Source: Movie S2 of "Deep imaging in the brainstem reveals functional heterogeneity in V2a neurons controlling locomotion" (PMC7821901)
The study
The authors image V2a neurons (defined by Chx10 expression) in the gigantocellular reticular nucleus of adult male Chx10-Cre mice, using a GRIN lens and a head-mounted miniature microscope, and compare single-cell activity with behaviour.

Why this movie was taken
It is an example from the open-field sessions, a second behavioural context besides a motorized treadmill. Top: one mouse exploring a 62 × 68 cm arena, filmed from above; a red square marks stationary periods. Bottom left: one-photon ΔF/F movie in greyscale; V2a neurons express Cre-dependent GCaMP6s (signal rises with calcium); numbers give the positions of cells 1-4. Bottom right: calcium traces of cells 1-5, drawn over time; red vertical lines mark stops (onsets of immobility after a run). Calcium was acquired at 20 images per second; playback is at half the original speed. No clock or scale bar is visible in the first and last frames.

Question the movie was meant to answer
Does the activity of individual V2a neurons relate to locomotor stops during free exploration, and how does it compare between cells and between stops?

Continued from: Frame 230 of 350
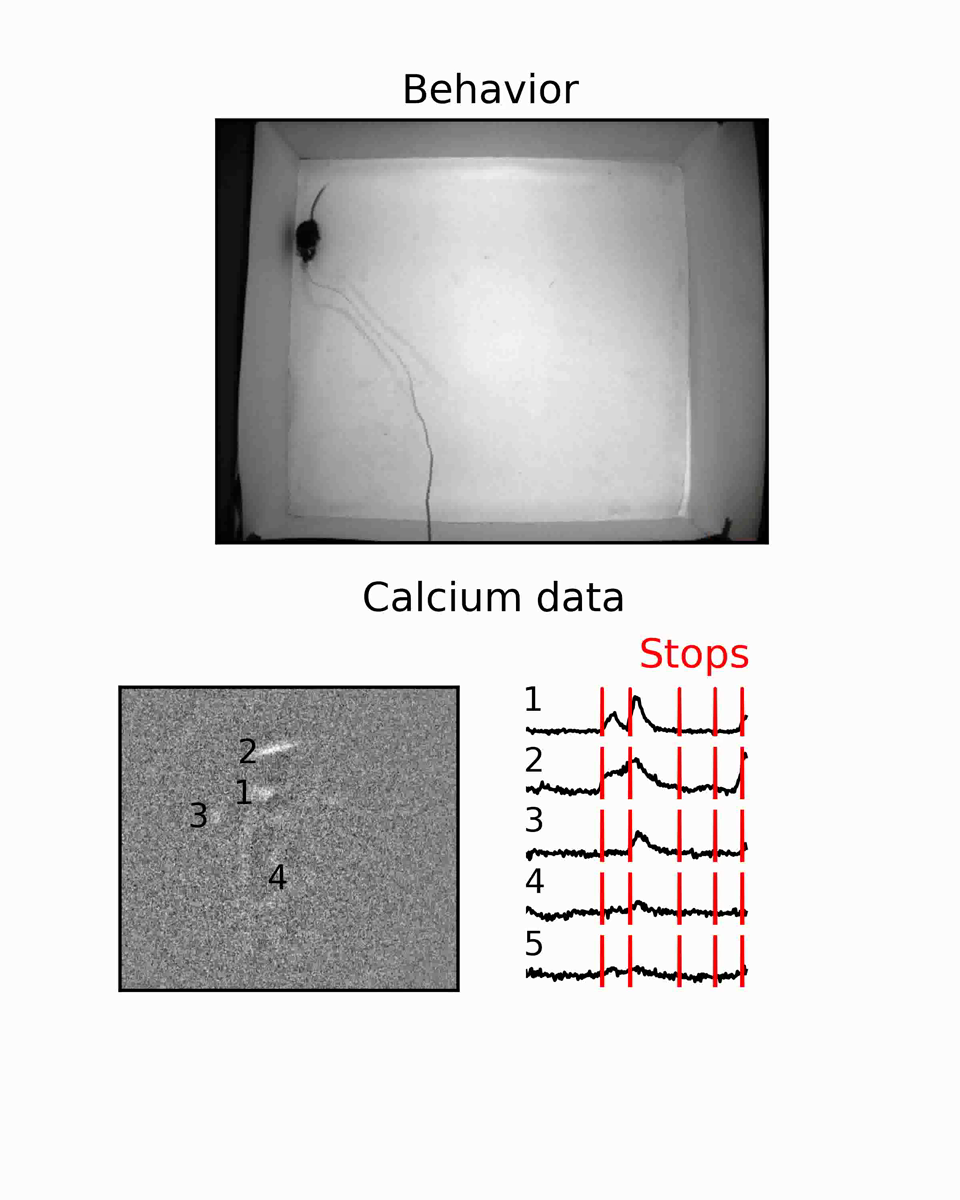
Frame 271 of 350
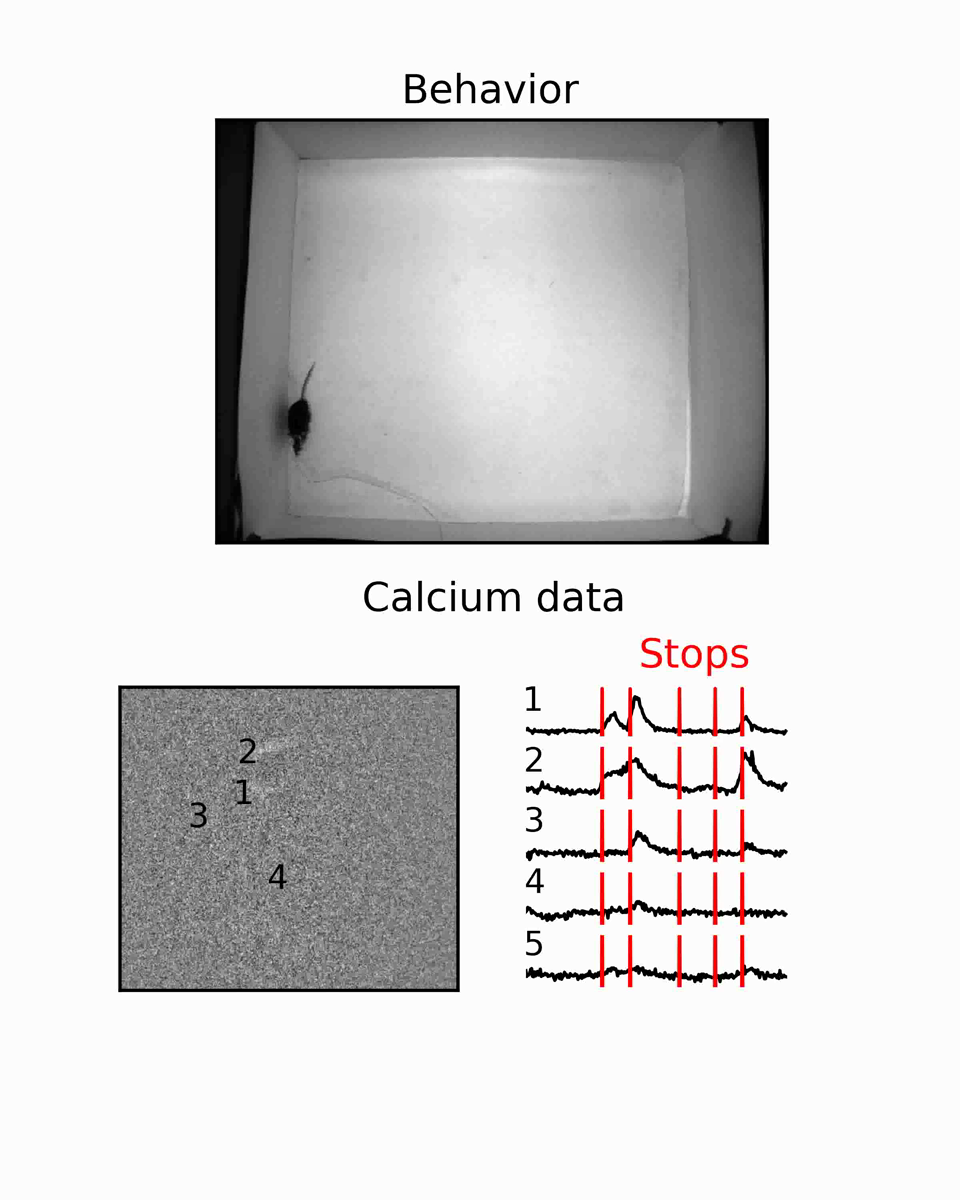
V2a neurons 1–3 let their calcium fall after the fifth stop as the mouse leaves it and walks on along the side wall. Cell 1 peaks just after the stop line, below both its earlier peaks, and cell 3 gives only a small bump. Cell 2 reaches its highest level so far, with a notched peak that suggests two bursts in quick succession. Cell 5 shows a weak rise and cell 4 none. The balance among cells again differs from the second stop, where cell 1 rose far higher than it does here.

The animal first creeps forward while cell 2 is still near its peak, then covers nearly four trunk lengths as the signals decay. Slow GCaMP6s decay could explain that overlap, but weak firing may have continued into the first steps.

Progress is uneven, and a brief mid-walk slowing brings no new rise. At the end the mouse brakes sharply, losing its speed within about six frames, and faint patches reappear beside labels 2 and 1 with slight upturns in their traces. This may be another pre-stop burst, but no stop is scored yet.

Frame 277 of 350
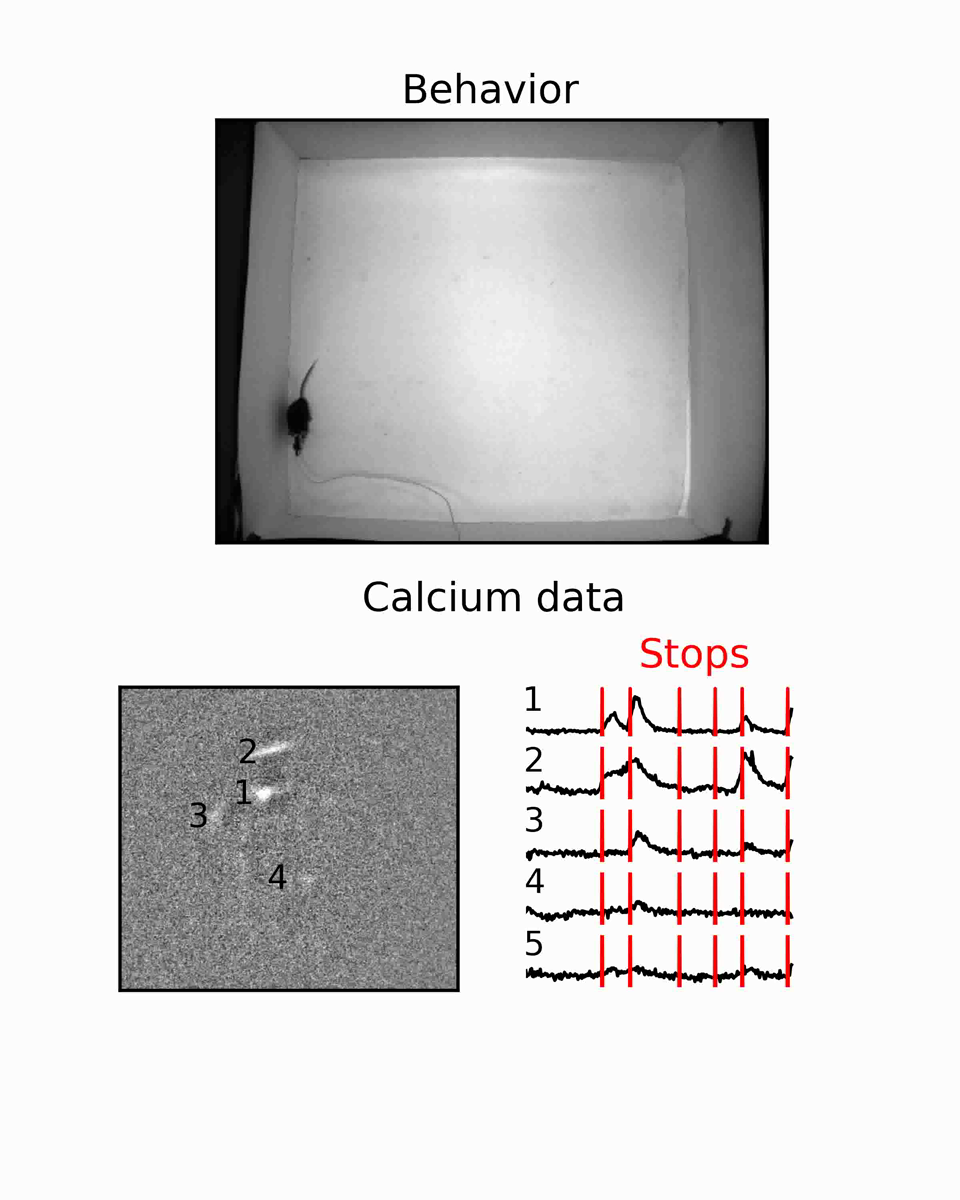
V2a neurons 1 and 2 fire strongly as the mouse makes its sixth scored stop, confirming that the faint upturns at the end of the walk were the start of a stop-related burst. Cell 2 was already rising just before the mouse was marked stationary, so its firing again probably began during the sharp braking. Cell 1 starts at almost the same time and climbs steeply past its first- and fifth-stop peaks, although cell 2 led it at the fifth stop. The balance within this subset therefore shifts from stop to stop.

Recruitment also looks broader: cell 3 rises modestly and cell 5 makes one of its clearest upturns so far, while cell 4's trace barely changes despite a faint patch nearby. Such a shared onset could include some tissue motion or out-of-focus fluorescence, but the sustained, unequal growth favours real firing.

The mouse is almost motionless, with only slight head adjustments, so no turn explains the burst. It stays there after the marker, which flags only the onset, has disappeared, and calcium is still rising.

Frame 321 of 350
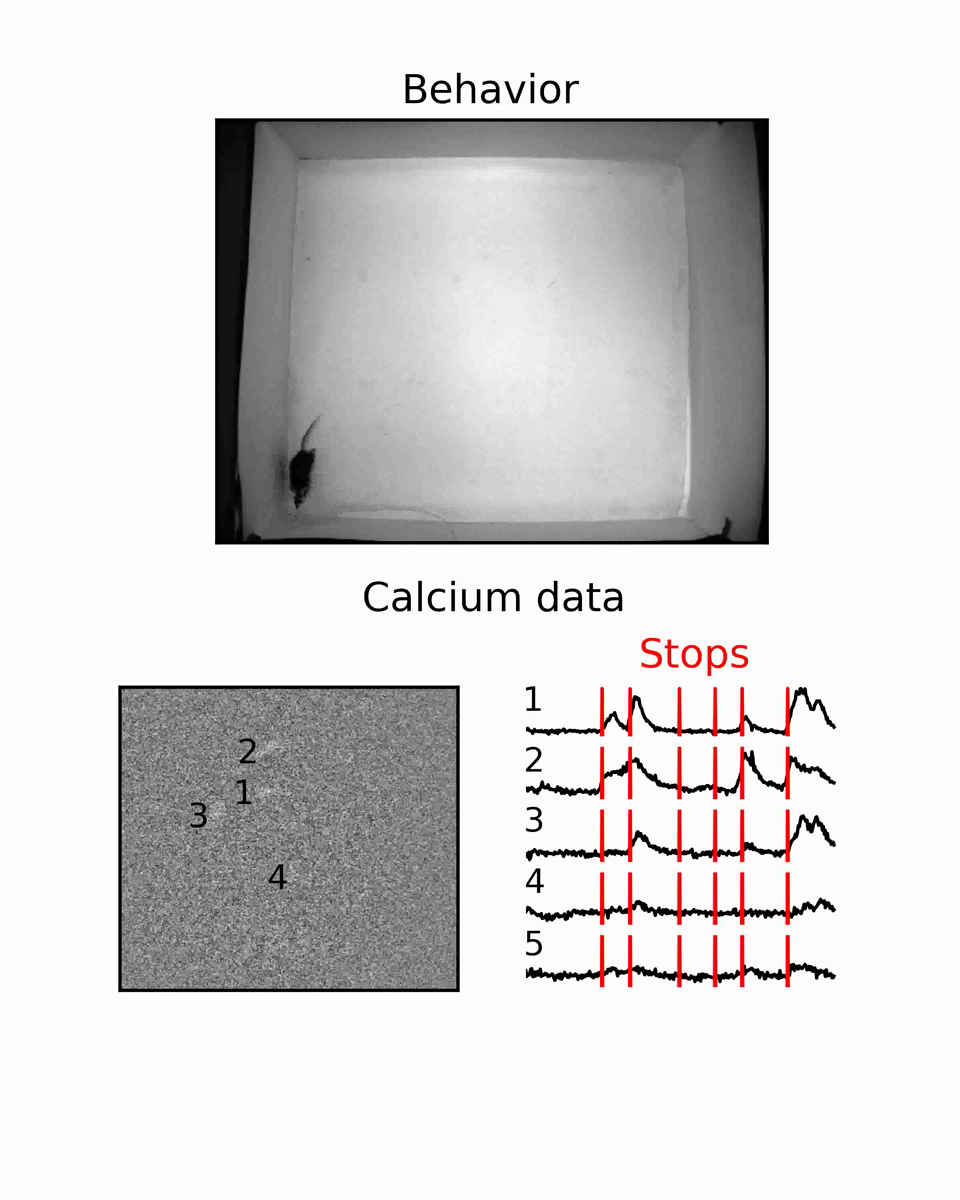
V2a neurons 1–3 give a prolonged response to the sixth stop, two-peaked in cells 1 and 3, and their calcium falls as the mouse sets off again. Cells 1 and 3 climb for about fifteen frames after the stop, while the animal is almost motionless, and reach their largest peaks so far. They then dip although the mouse has not walked off, so sustained strong firing is not needed to stay still. The mouse next shifts its trunk forward by about a tenth of its length and halts again; cells 1 and 3 rise anew as this small shift ends and peak in the stillness after it. GCaMP6s decay alone cannot produce a second rise, so both cells probably fired again, perhaps repeating on a small scale the burst that accompanies a stop, though a postural or head movement could also drive it. Cell 2 peaks earlier and declines over a long shoulder.

Cell 4 shows a small bump near each peak, larger at the second, and cell 5 a low, broad rise, so recruitment stays graded across cells. Calcium is already falling when the mouse starts to advance along the side wall by roughly a trunk length, and the patches beside labels 1–3 fade almost into the grain. This fits release of stepping as firing wanes, but firing's exact end is blurred by indicator decay.

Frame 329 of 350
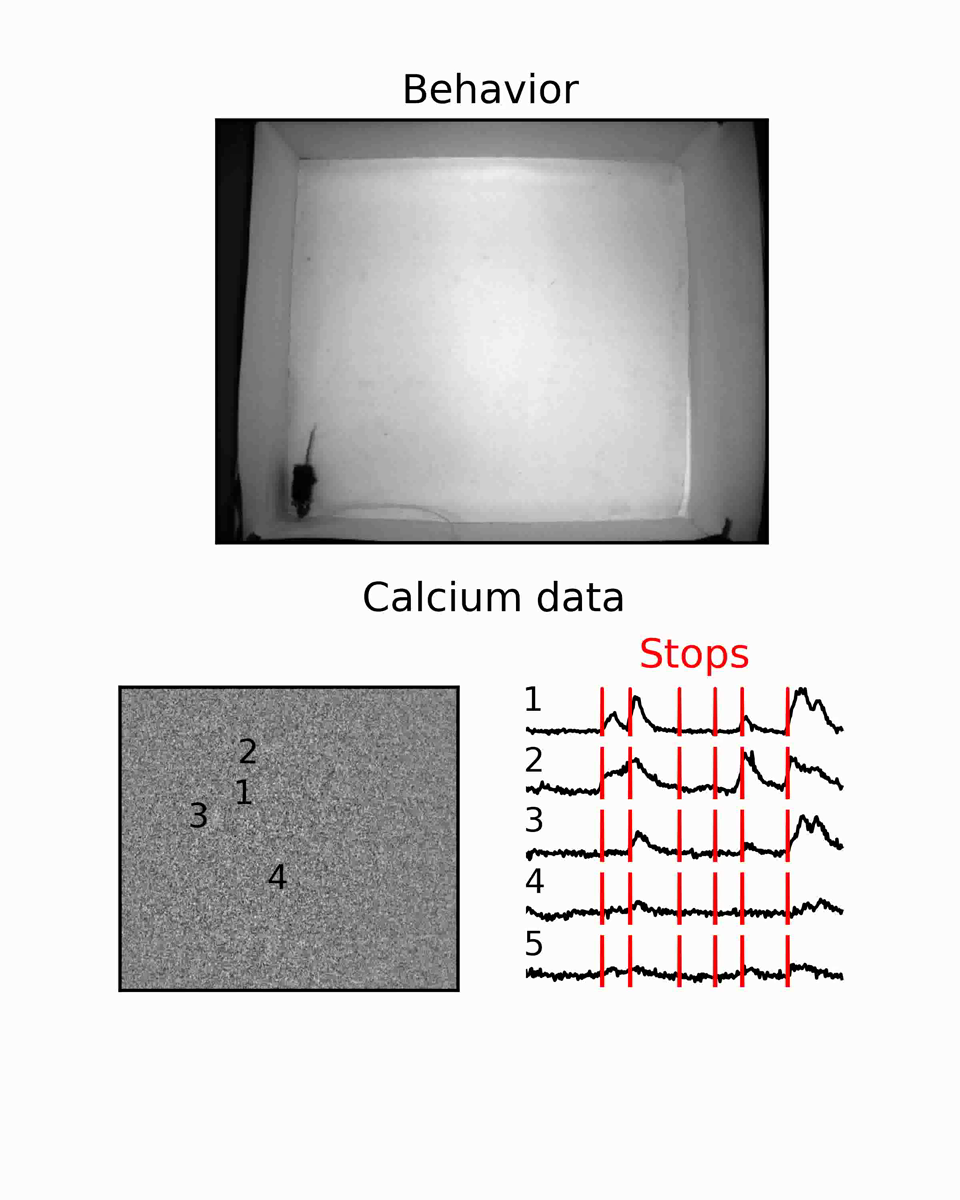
V2a neurons 1–3 nearly finish clearing the calcium left from the sixth stop, and no clear new burst appears as the mouse brakes into the next corner. Trace 1 is back at baseline apart from a tiny flicker. Cell 2 falls nearly as far, its last flick no larger than its usual wander, while cell 3, the slowest, is still slightly raised. The patches beside labels 1–3 sink into the ΔF/F grain. Cells 4 and 5 show nothing beyond noise.

The animal first creeps on by a fraction of a trunk length, straightening along the side wall until its head is close to the end wall. It then holds its place, motionless. No stop is scored yet, but similar slowing has preceded scored stops before.

At the fifth stop cell 2 was already rising steeply during braking, and at the sixth it was rising by the time the mouse had halted, so this halt looks more like the silent third stop, also made in a corner. Perhaps a wall ahead lets stepping end with little V2a drive, though a burst just begun would still be hidden.

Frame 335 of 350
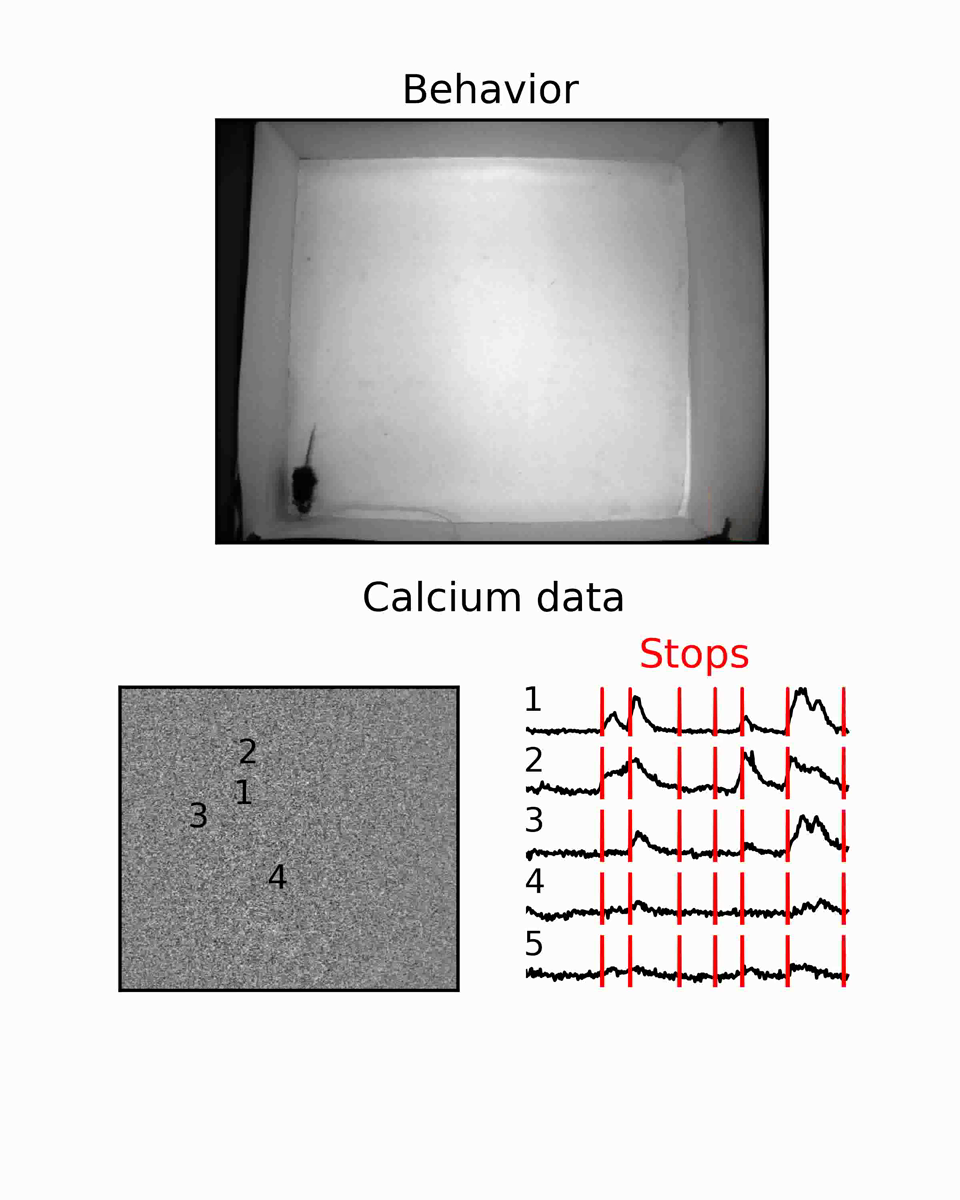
V2a neurons 1–5 show no clear calcium rise as the mouse makes its seventh scored stop, so the braking into the corner did end in scored immobility. The animal stays motionless with its head close to the end wall, and only its head begins to stir once the stationary marker has gone. Traces 1 and 2 remain near baseline past the stop line, cell 3 loses the last of its earlier signal, and cell 2's slight upward wobble is no larger than its usual wander.

Cells 1 and 2 were already rising this soon after the first stop, and cell 2 before the fifth and sixth, so an equally early burst is absent; a delayed one remains possible. This resembles the silent corner stop, the third, and fits the guess that a wall ahead reduces the need for V2a drive. However, the fourth stop was also silent without a wall ahead, so a corner cannot be the whole explanation.

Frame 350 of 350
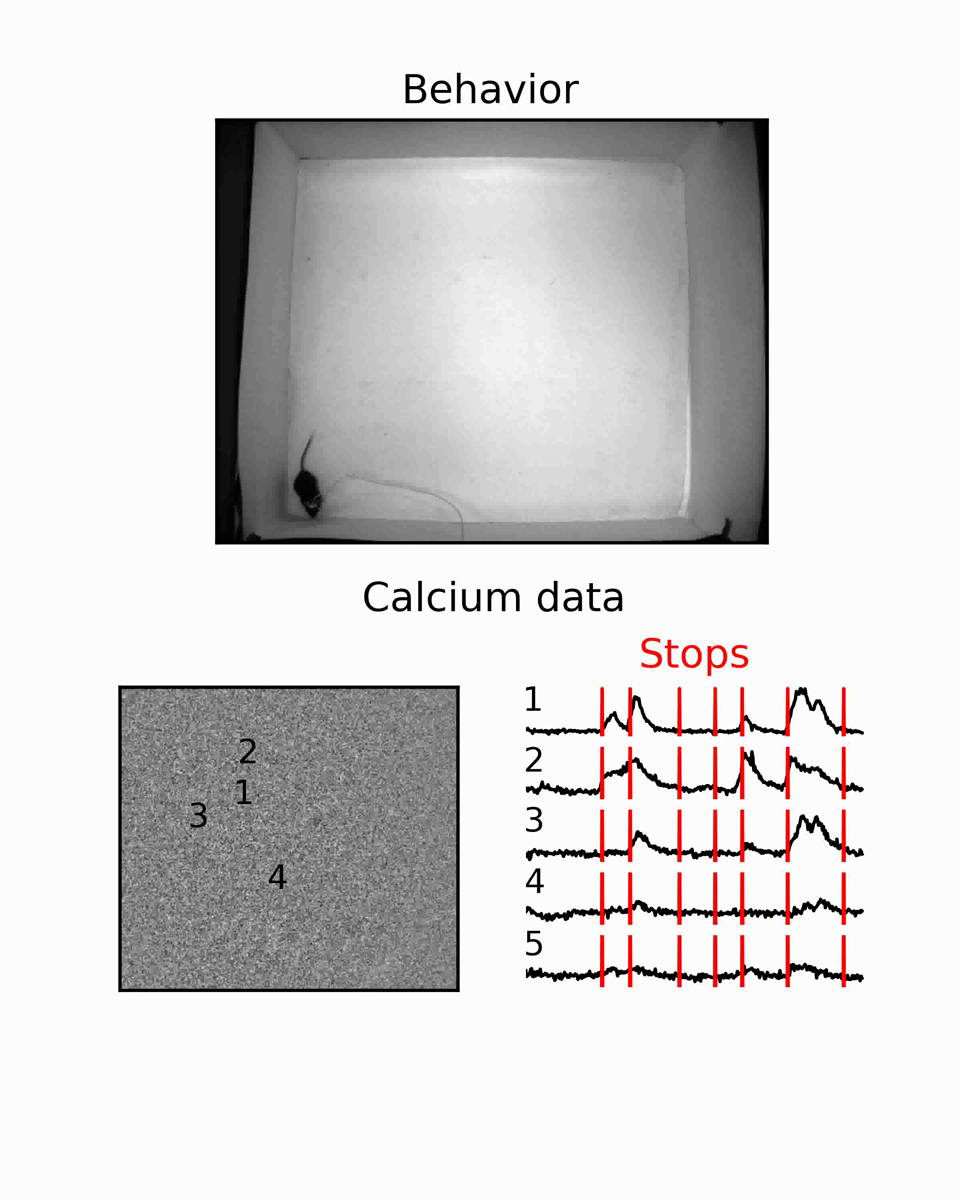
V2a neurons 1–5 stay near baseline well past the seventh stop, so the delayed response left open earlier does not appear. Cell 1 had peaked by a shorter delay after the first, second, fifth and sixth stops, so a comparable burst here is unlikely. The mouse keeps its rump in the corner while its head and forebody bend left along the end wall, then settles again. This small reorientation recruits none of the cells, as with the larger left turn after the third stop.

Across the movie, the large calcium rises cluster around stops, some starting during braking, but only four of seven stops evoke them. Cells 1 and 2 join all four with shifting strength, cell 3 joins mainly the second and sixth, cell 4 shows small bumps at those two, and cell 5 gives a low rise at all four. These neurons therefore look stop-related but not obligatory for every halt. Other V2a cells, undetected firing or different circuits may have supported the silent stops, and correlation alone cannot show that these bursts cause stopping.

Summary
V2a neurons of the gigantocellular reticular nucleus are excitatory. In earlier work, activating brainstem V2a neurons on both sides stopped locomotion, probably through spinal inhibition (PMC8715053). This movie shows how a few of them behave when a mouse stops by itself; with no clock, times are frame numbers. Cells 1–5 stay near baseline as the mouse turns, sets off and walks (frames 1–79). After abrupt braking, the first scored stop brings a calcium rise in cell 2, then cell 1 about three frames later (frames 80–85). At the second they peak higher and cell 3 joins; calcium is already falling before the mouse moves off (frames 109–143). The third and fourth stops evoke no clear rise (frames 160–216). Around the fifth, cell 2 reaches its highest level and rises before the stop line (frames 220–230). The sixth brings the broadest, longest response, two-peaked in cells 1 and 3 (frames 271–321). The seventh is silent (frames 330–350). The stationary marker flashes only at stop onset; the mouse often stays still longer. GCaMP6s lags and outlasts spiking, so firing times are approximate.

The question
Partly. Large calcium rises in individual V2a neurons cluster around locomotor stops. Turning, departure and steady walking show no comparable new rises, except that cell 2 climbs further during the left pivot between the first two stops (frames 100–108); a similar left turn after the third stop brings none. The relation is neither fixed nor obligatory: four of seven stops evoke clear responses (first, second, fifth and sixth; frames 80–94, 106–143, 220–245, 271–321), while three do not (frames 160–196, 197–216, 330–350). Cells 1 and 2 join all four with shifting strength, cell 3 mainly the second and sixth, cell 4 weakly at those two, and cell 5 with a low rise at all four. The final traces (frame 350) show this best; heights compare safely within a cell, less so between cells, because traces may be scaled separately. One mouse, five cells and seven stops cannot establish typical rates, exact spike timing or cause.

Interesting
1. The five cells are quiet together at the third, fourth and seventh stops but vary in balance at the others. A shared input may gate the group while cell-specific inputs set strength. Confidence is moderate: seven stops are few, and out-of-focus light may inflate shared responses, especially cell 5's low ones. Many more stops, two-photon imaging and recordings of inputs would test this.

2. Two silent stops occur in corners, one of them after a fast walk that slowed gradually over some sixteen frames (frames 143–159); the remaining silent stop, the fourth, follows a short, slow advance. The first and sixth stops, by contrast, follow abrupt braking from a fast walk. Gradual or obstacle-guided halts may need less V2a drive. Confidence is low, because the second and fifth stops end slow, short movements yet recruit cells strongly. Measuring deceleration and wall distance over many stops, and placing removable barriers, would help.

3. During the sixth stop, cells 1 and 3 dip while the mouse has not yet walked off, then rise again as it ends a forward shift of about a tenth of its trunk length (frames 287–304). The second rise may be a small repeat of the stop burst, or accompany head or postural movement; the dip suggests that strong firing is not needed to hold immobility. Renewed firing is likely, its role uncertain. Neck-muscle and head-motion recordings, plus brief silencing during immobility, could separate these.

